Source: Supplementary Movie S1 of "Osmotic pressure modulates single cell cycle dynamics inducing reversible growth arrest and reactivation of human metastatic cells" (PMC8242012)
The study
The authors raise the osmolality of the culture medium with polyethylene glycol (PEG 300) and use time-lapse imaging of a cell cycle reporter to test what osmotic pressure does to proliferation, the cell cycle, nuclear growth and migration of human breast cancer cells.

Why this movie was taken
It compares cell populations in ordinary medium and in the highest PEG dose. The cells are MDA-MB-231 stably expressing FUCCI2 (MDA-FUCCI2). Left panel: control, 320 mOsm/kg. Right panel: PEG++, 3% PEG 300, 460 mOsm/kg. Cells were seeded in their test medium and left to adhere for 24 h before imaging, so the PEG++ cells are already exposed at time 0. Grey is phase contrast. Red nuclei carry mCherry-hCdt1, the only reporter seen in G1; green is mVenus-hGeminin, which appears once S/G2/M starts; yellow is where red and green overlap. Widefield, 10x objective, one image every 30 min for 90 h; clock in hours. Scale bars 200 µm.

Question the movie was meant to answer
Do cell number and the mix of reporter colours change differently over 90 h in the two media, and if so, when and how?

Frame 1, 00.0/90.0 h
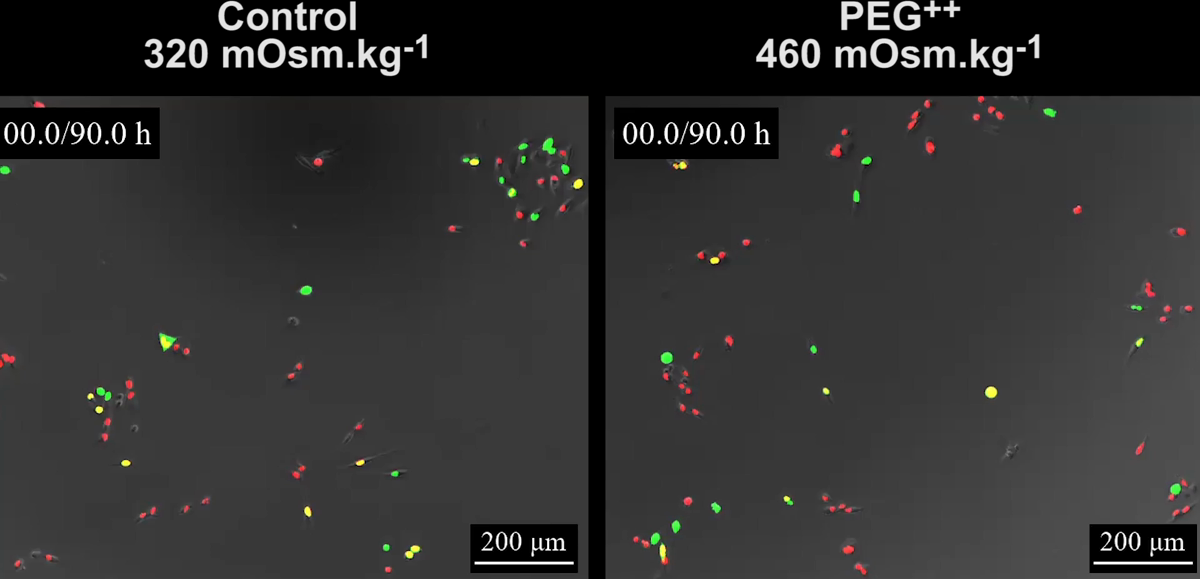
These breast cancer cells carry two reporters that follow the cell's own protein-destruction machinery. In G1, APC/C-Cdh1 destroys mVenus-hGeminin while mCherry-hCdt1 accumulates. Once S phase starts, SCF-Skp2 removes hCdt1 and geminin builds up until mitosis, so nuclei holding both reporters are mostly around the G1/S transition. Raised osmolality draws water out of cells and crowds their contents. Cells usually recover some volume by taking up ions and organic osmolytes, but whether they can still grow, enter S phase and divide at a normal rate is what the movie tests.

Both populations are sparse and similar in number, roughly 50 to 70 nuclei each, as single cells and loose clusters with plenty of free substrate, so crowding should not limit division yet. Both are cycling asynchronously, but the PEG++ cells already lean toward G1: most of their nuclei carry only hCdt1, whereas close to half of control nuclei contain geminin, including much of one large cluster. After 24 h of exposure this may be an early delay in G1, though one small field could mislead. A few PEG++ cells are large, round and filled with geminin, probably rounded for mitosis with the nuclear envelope broken down, although poor attachment could look similar.

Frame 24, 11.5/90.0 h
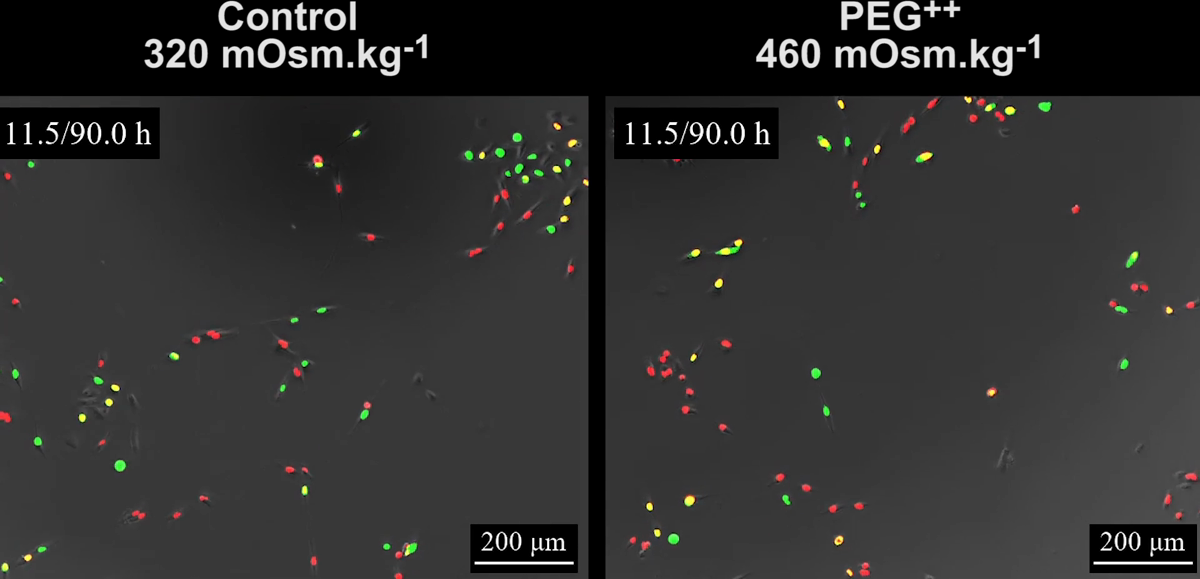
Both populations are still cycling, so 460 mOsm/kg has not imposed a complete block. In PEG++, several groups that held only hCdt1 at time 0 gained geminin, consistent with entry into S phase, and the hCdt1-only share falls from about 70% to just over 50%. Some rounded cells divided or lost geminin. Yet most of one group of about ten neighbours stayed hCdt1-only, which suggests a long or variable G1. Overall numbers have so far changed only modestly.

In control, a large cell carrying both reporters crawled roughly 250 µm, rounded by 6 h, and by 7.5 h left two hCdt1-only nuclei. Double-positive cells therefore include cells about to divide as well as the G1/S cells I stressed earlier. SCF-Skp2 should remove this hCdt1 fragment in FUCCI2 (PMC10958192), so removal is probably incomplete in some cells. A similar PEG++ cell stayed round, pushing out a small protrusion, until it split at 8 h; both daughters were hCdt1-only by 9.5 h, so it divided late. One daughter showed geminin again from 10.5 h. Control cells disperse widely while many PEG++ cells barely move, suggesting reduced motility too.

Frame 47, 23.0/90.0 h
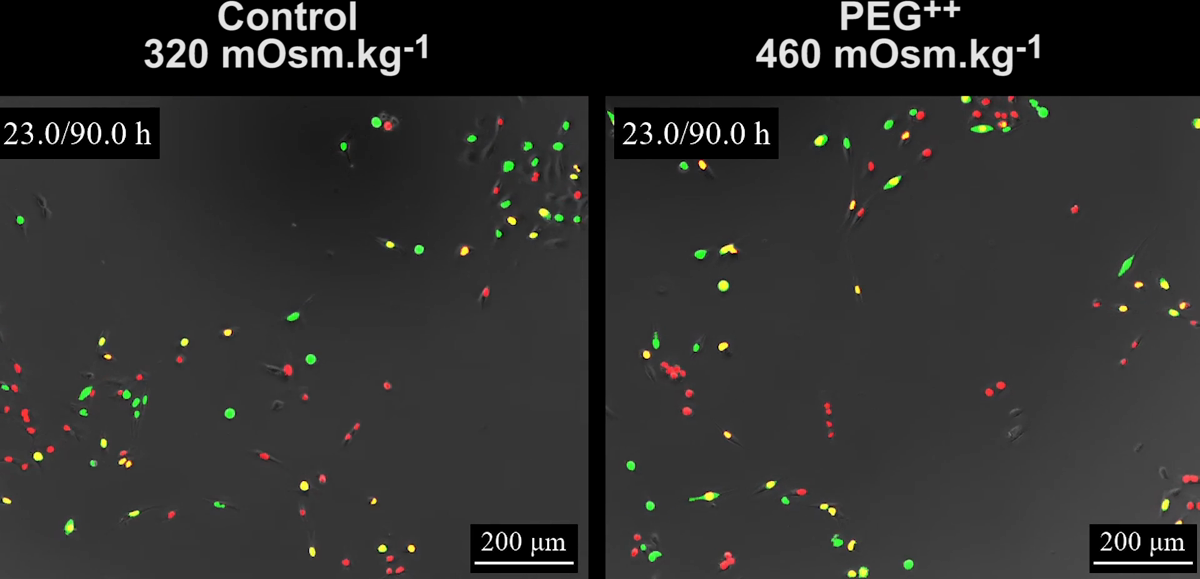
Hyperosmotic cells are still completing the cycle, so PEG++ is slowing or desynchronising growth rather than arresting it. Two adjacent geminin-positive PEG++ cells become contorted from 19.5 h, and four hCdt1-only nuclei replace them by 23 h: both probably divided, and APC/C-Cdh1 cleared geminin from the daughters. One of the pair looked round from 11.5 h, long before dividing, so rounding alone may reflect poor spreading.

G1 exit also continues: enough hCdt1-only PEG++ cells gained geminin that the early G1 bias is gone, with about 40% hCdt1-only in both media. Exit is not always productive. The daughter that regained geminin at 10.5 h loses it again by 21 h without dividing, and the sister pair is then hCdt1-only. A tight subgroup in the left cluster and an isolated cell remain hCdt1-only throughout.

In control, double-positive cells in the left cluster become mostly geminin-only by about 17 h, consistent with hCdt1 destruction in S phase. Another geminin-positive cell crawls about 230 µm, then rounds, probably for mitosis. Both populations have grown, without a clear difference in number yet; PEG++ cells still generally move less.

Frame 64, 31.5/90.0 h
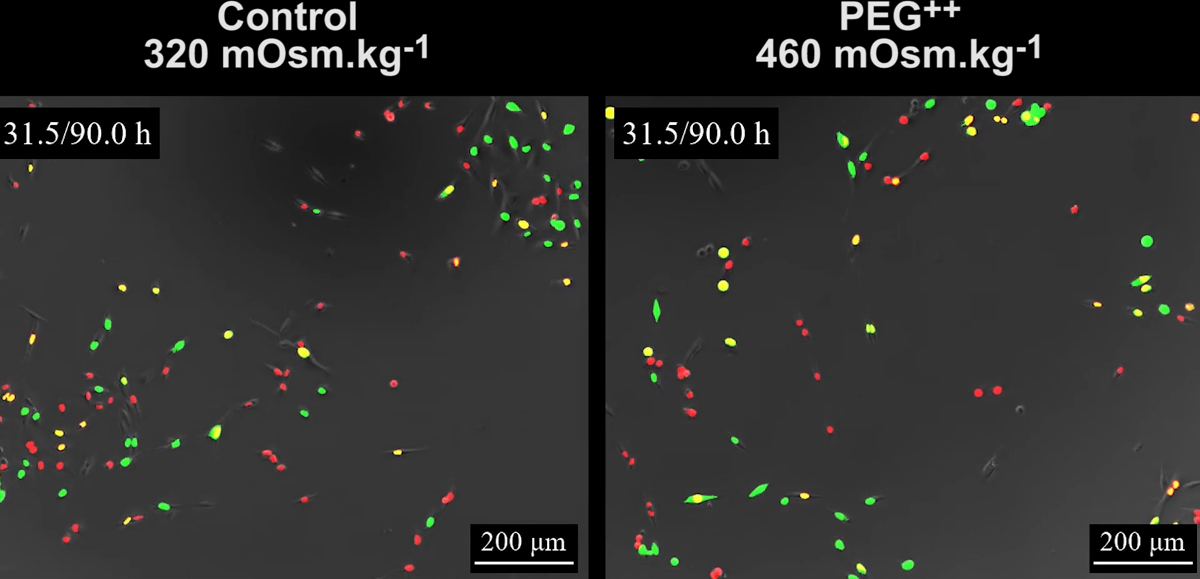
PEG++ cells have left G1 in a broad wave: around 25 to 30 h only about a third are hCdt1-only, fewer than the roughly 43% in control, so the early G1 bias was a delay for most of them. Yet S/G2/M does not feed growth as fast. Both fields hold about 85 labelled nuclei until 30 h, then control pulls ahead to roughly 100 against 75 to 80. In control, large round geminin-filled cells lose the signal between 23 and 24.5 h. Nearly unlabelled cells lie where they stood, probably early-G1 daughters in which APC/C-Cdh1 has cleared geminin but hCdt1 has yet to accumulate, so counting nuclei misses newborns. Another large control cell crawls about 200 µm.

In PEG++, several hCdt1-only cells in the upper cluster gain geminin, and a spread geminin-positive cell near the right margin rounds after 30 h, probably for mitosis. The four recent daughters spread apart yet remain hCdt1-only, as do an isolated cell, a separate pair and much of the left subgroup. One round double-positive cell stays in place for all 8.5 h, too long for normal mitosis; arrest or poor spreading could explain it. Slowing is therefore uneven, with some cells held in G1 and others after it.

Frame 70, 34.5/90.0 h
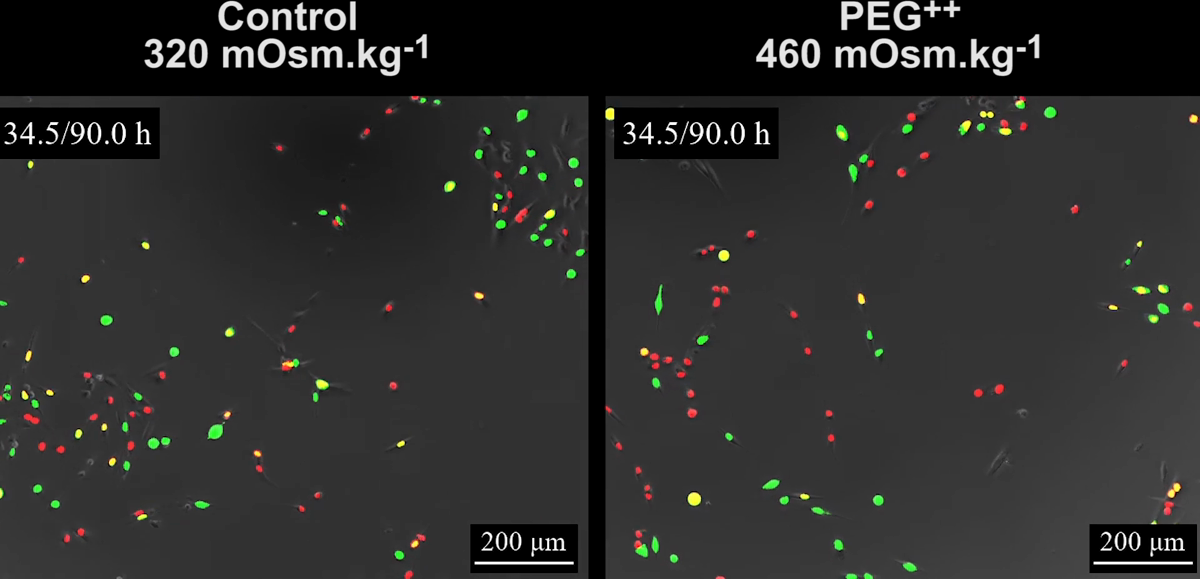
Control cells are passing quickly through mitosis. In the left cluster, two geminin-positive cells round up, one by 32.5 h and another by 33.5 h. Each loses the signal within about 1 to 1.5 h, leaving nearly unlabelled cells nearby, as expected if APC/C-Cdc20 starts geminin destruction at anaphase and Cdh1 then keeps it low in newborn G1 cells. A third rounds by 34.5 h.

PEG++ cells also divide, but their timing varies more. One of two round double-positive cells gives way to hCdt1-only nuclei by about 34 h, so prolonged rounding need not mean permanent arrest; its neighbour stays round and double-positive. The rounded cell near the right margin is a doublet by 32.5 h, yet its small daughters still hold geminin at 34.5 h, so clearance after division can be slow. Lower in the field, a spread double-positive cell rounds by 32.5 h and is still round 2 h later, possibly a slow mitosis. Unlabelled cells beside the round pair have probably begun accumulating hCdt1, since hCdt1-only nuclei now occupy their place.

The four earlier daughters, the separate pair and the isolated cell remain hCdt1-only, which supports a prolonged G1 in some cells. Total numbers change too little in 3 h to judge.

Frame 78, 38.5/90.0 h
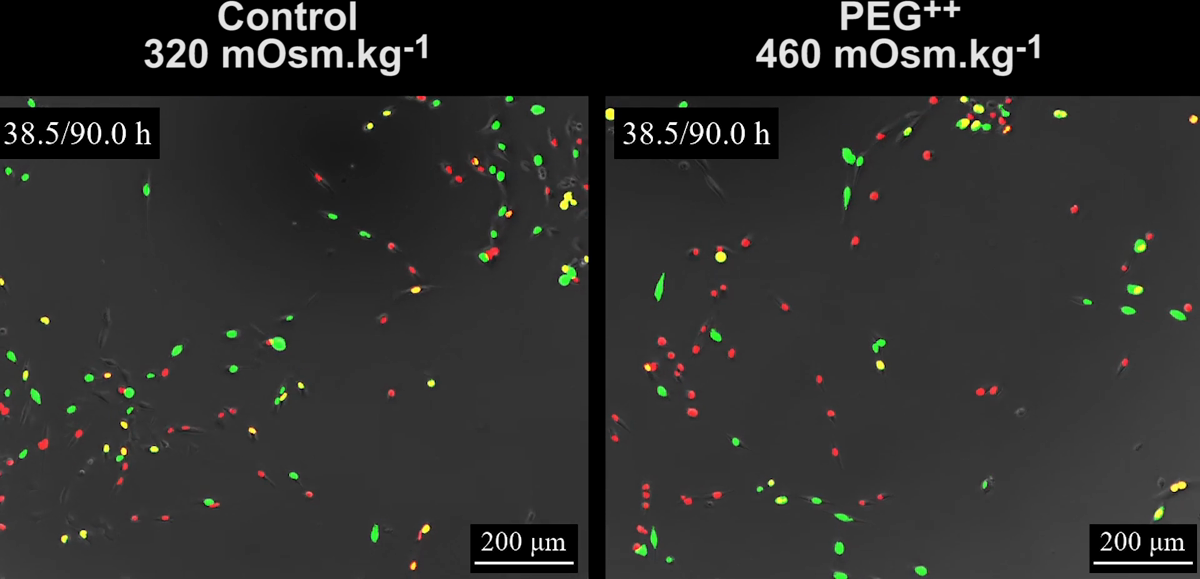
Dividing cells in PEG++ are completing mitosis, though some take longer than controls. The lower PEG++ cell, which had rounded by 32.5 h, holds both reporters until 36 h, when it becomes irregular, and hCdt1-only nuclei replace it by 36.5 h. Its rounding thus lasted about 3.5 to 4 h, probably a slow spindle-checkpoint exit. A nearby geminin-positive cell becomes a doublet at 35 h and loses its signal by 36 h, and two hCdt1-only nuclei lie there by 38.5 h. A second doublet, formed at 37 h, still holds geminin at 38.5 h, so clearance is quick in some daughters and slow in others. The upper round double-positive cell still has not divided.

In control, the large geminin-positive cell rounds at 35 h and hCdt1-only nuclei occupy its place by 36 h. Other rounded control cells also lose geminin within about an hour or two. One double-positive control cell becomes geminin-only by 37 h, consistent with hCdt1 destruction in S phase.

In PEG++, the isolated cell, the separate pair and much of the left group remain hCdt1-only, and as the earlier wave divides, hCdt1-only cells rise to about half. Long G1 is one brake; slow exit from S/G2/M is another.

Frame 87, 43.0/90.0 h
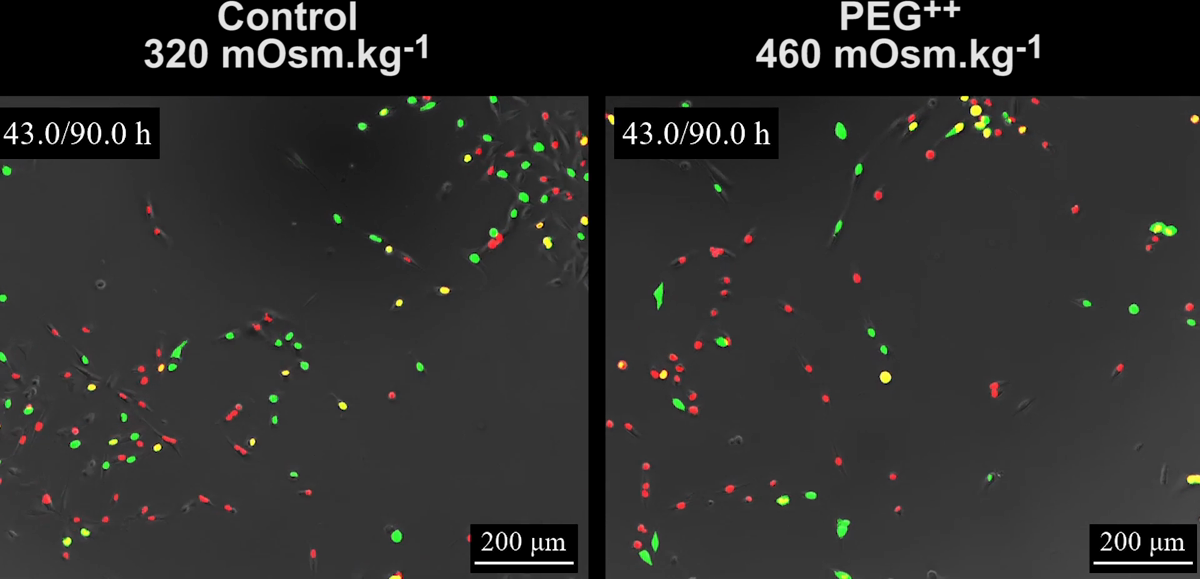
Control cells are turning over quickly through mitosis, and their number is pulling ahead, at about 110 labelled nuclei against about 85 in PEG++. An isolated control cell, elongated at 38.5 h, is round by 40 h and is an unlabelled doublet by 40.5 h. Its two daughters are hCdt1-only by 42.5 to 43 h, so these newborns stay dark for about 2 h before hCdt1 reaccumulates. A large control cell rounds at 39 h and leaves unlabelled cells by 40 h. With such births, hCdt1-only nuclei are now common in the left control cluster too, so the proportion of hCdt1-only cells at one time cannot measure G1 length.

In PEG++, the long-rounded double-positive cell finally gives way to apparently paired hCdt1-only nuclei by 43 h, probably a late division, though slippage remains possible. The daughters of the 37 h division clear geminin only between about 39.5 and 42.5 h. A lower geminin-positive cell rounds and loses its signal within about an hour and a half, so mitotic speed still varies. A double-positive cell has newly rounded, and a geminin-positive cell toward the right margin has been round since 41.5 h. The isolated cell, the separate pair and the left column remain hCdt1-only, which favours prolonged G1 there.

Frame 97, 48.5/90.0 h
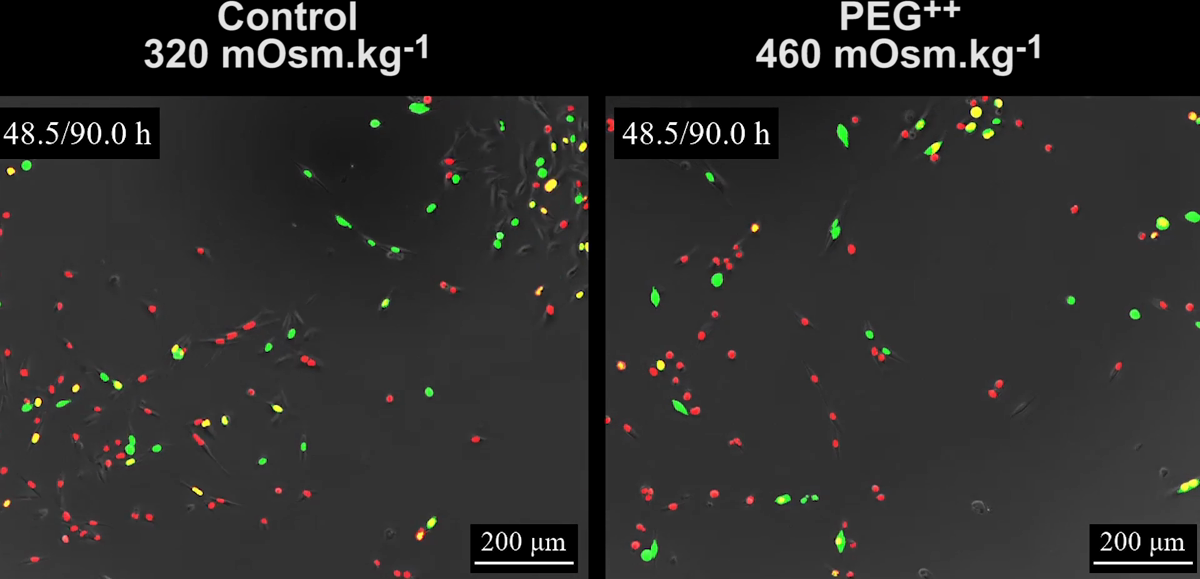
Control cells keep moving quickly through mitosis. A double-positive cell between the clusters rounds between 46 and 47 h and is two hCdt1-only nuclei by 48.5 h. Another at the upper cluster's edge is round at 47 h and a doublet still holding both reporters by 47.5 h, as if caught before geminin was fully destroyed. Not every newborn goes dark, then; daughters of mothers already carrying hCdt1 probably inherit it. Many upper-cluster cells are now unlabelled, so control births are probably undercounted.

In PEG++, the recently rounded double-positive cell stays round through 45 h and is two hCdt1-only nuclei by 46 h, so not every mitosis there is greatly prolonged. One upper-left cell gains geminin from 47.5 h while retaining hCdt1, consistent with G1/S. A rounded geminin-positive cell becomes two small bodies by 48.5 h, division or fragmentation, and the one toward the right margin is still round after 7 h. The isolated cell, the separate pair and most of the left column remain hCdt1-only, about 60% of PEG++ nuclei. Others are held on the far side of G1: a lower-row cell and a right-margin cell have kept geminin since about 33 h without dividing. Both kinds of delay fit the flat PEG++ count, still about 85.

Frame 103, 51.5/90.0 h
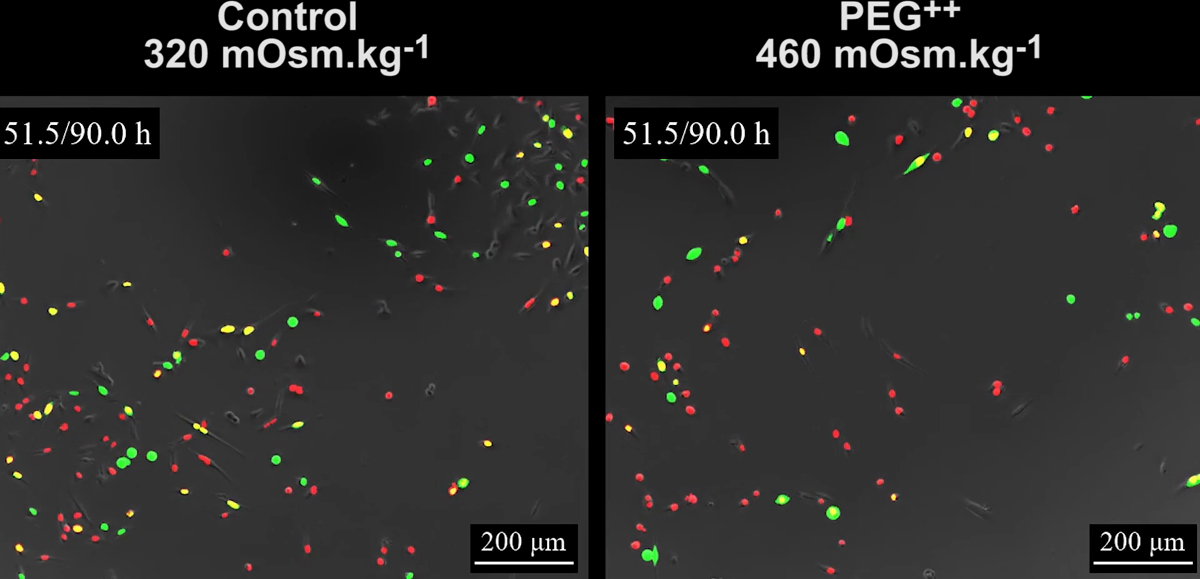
Many control cells are now leaving G1, matching their brisk mitoses. The chain of hCdt1-only cells at the upper edge of the left cluster gains geminin from 49 h, and two nuclei are clearly double-positive by 50 h; two isolated cells do the same. This is consistent with APC/C-Cdh1 shutting off before SCF-Skp2 removes hCdt1. A double-positive control cell rounds by 49.5 h and is an unlabelled doublet by 51 h, so daughters of double-positive mothers do not always retain visible hCdt1, contrary to my inheritance suggestion.

PEG++ cells still cycle: a central hCdt1-only cell becomes double-positive after 49.5 h, probably entering S phase. The earlier small bodies fade by 49.5 h, which favours division but does not exclude fragmentation. The right-margin geminin-positive cell, round since 41.5 h, finally becomes lobed at 50.5 h and is two small bodies by 51.5 h, still positive: after some 8 to 9 h rounded, these are perhaps daughters clearing geminin slowly, or fragments. A lower cell has stayed round since about 49.5 h. The separate pair and much of the left column remain hCdt1-only, still supporting prolonged G1 in those cells.

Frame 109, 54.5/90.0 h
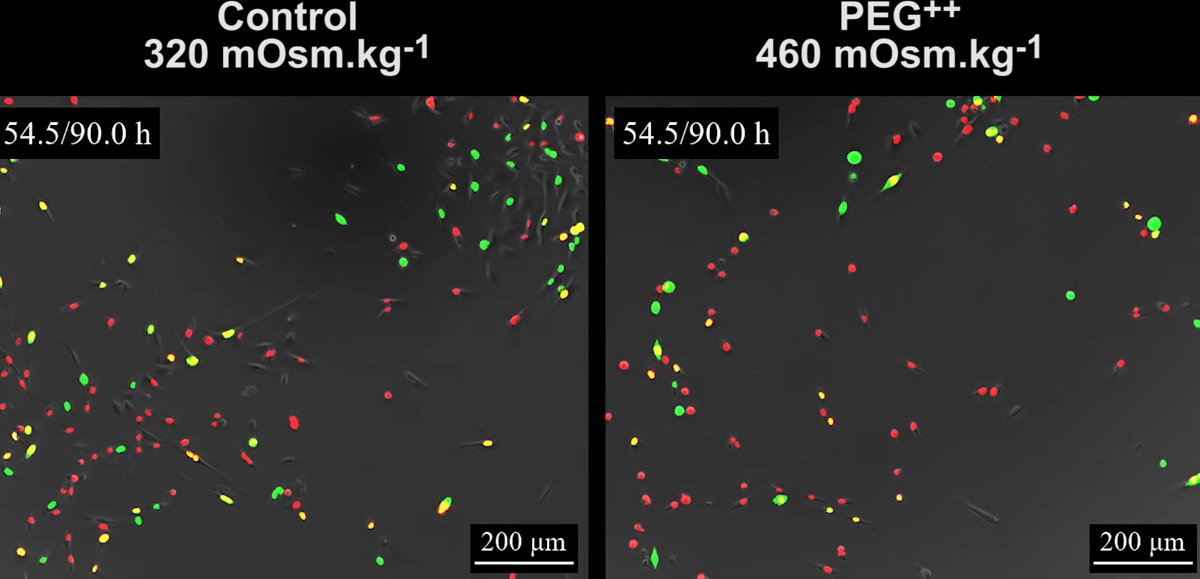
Control cells complete a burst of fast mitoses. About six rounded geminin-positive cells around the left cluster lose the signal between 51.5 and 52.5 h, one via a brief geminin-positive doublet, and unlabelled cells lie nearby. An isolated cell between the clusters is an unlabelled doublet by 52.5 h. More hCdt1-only nuclei then appear among the left-cluster cells by 54.5 h, consistent with newborns reaccumulating hCdt1.

PEG++ cells also divide, but some daughters clear geminin slowly. The lower cell, round since about 49.5 h, splits by 52 h, and its apparent daughters still hold both reporters at 54.5 h, perhaps because APC/C-Cdh1 acts weakly; early re-entry into S phase is less likely. The two small bodies at the right margin go dark by 52.5 h and carry only hCdt1 by 54.5 h, so that long-rounded cell did divide. Three large geminin-positive cells, in the upper group, at the upper left and at the right margin, are round by about 53.5 h and remain so, while two central cells become double-positive, probably at G1/S. Much of the left column remains hCdt1-only, so G1 delay persists beside slow passage through S/G2/M.

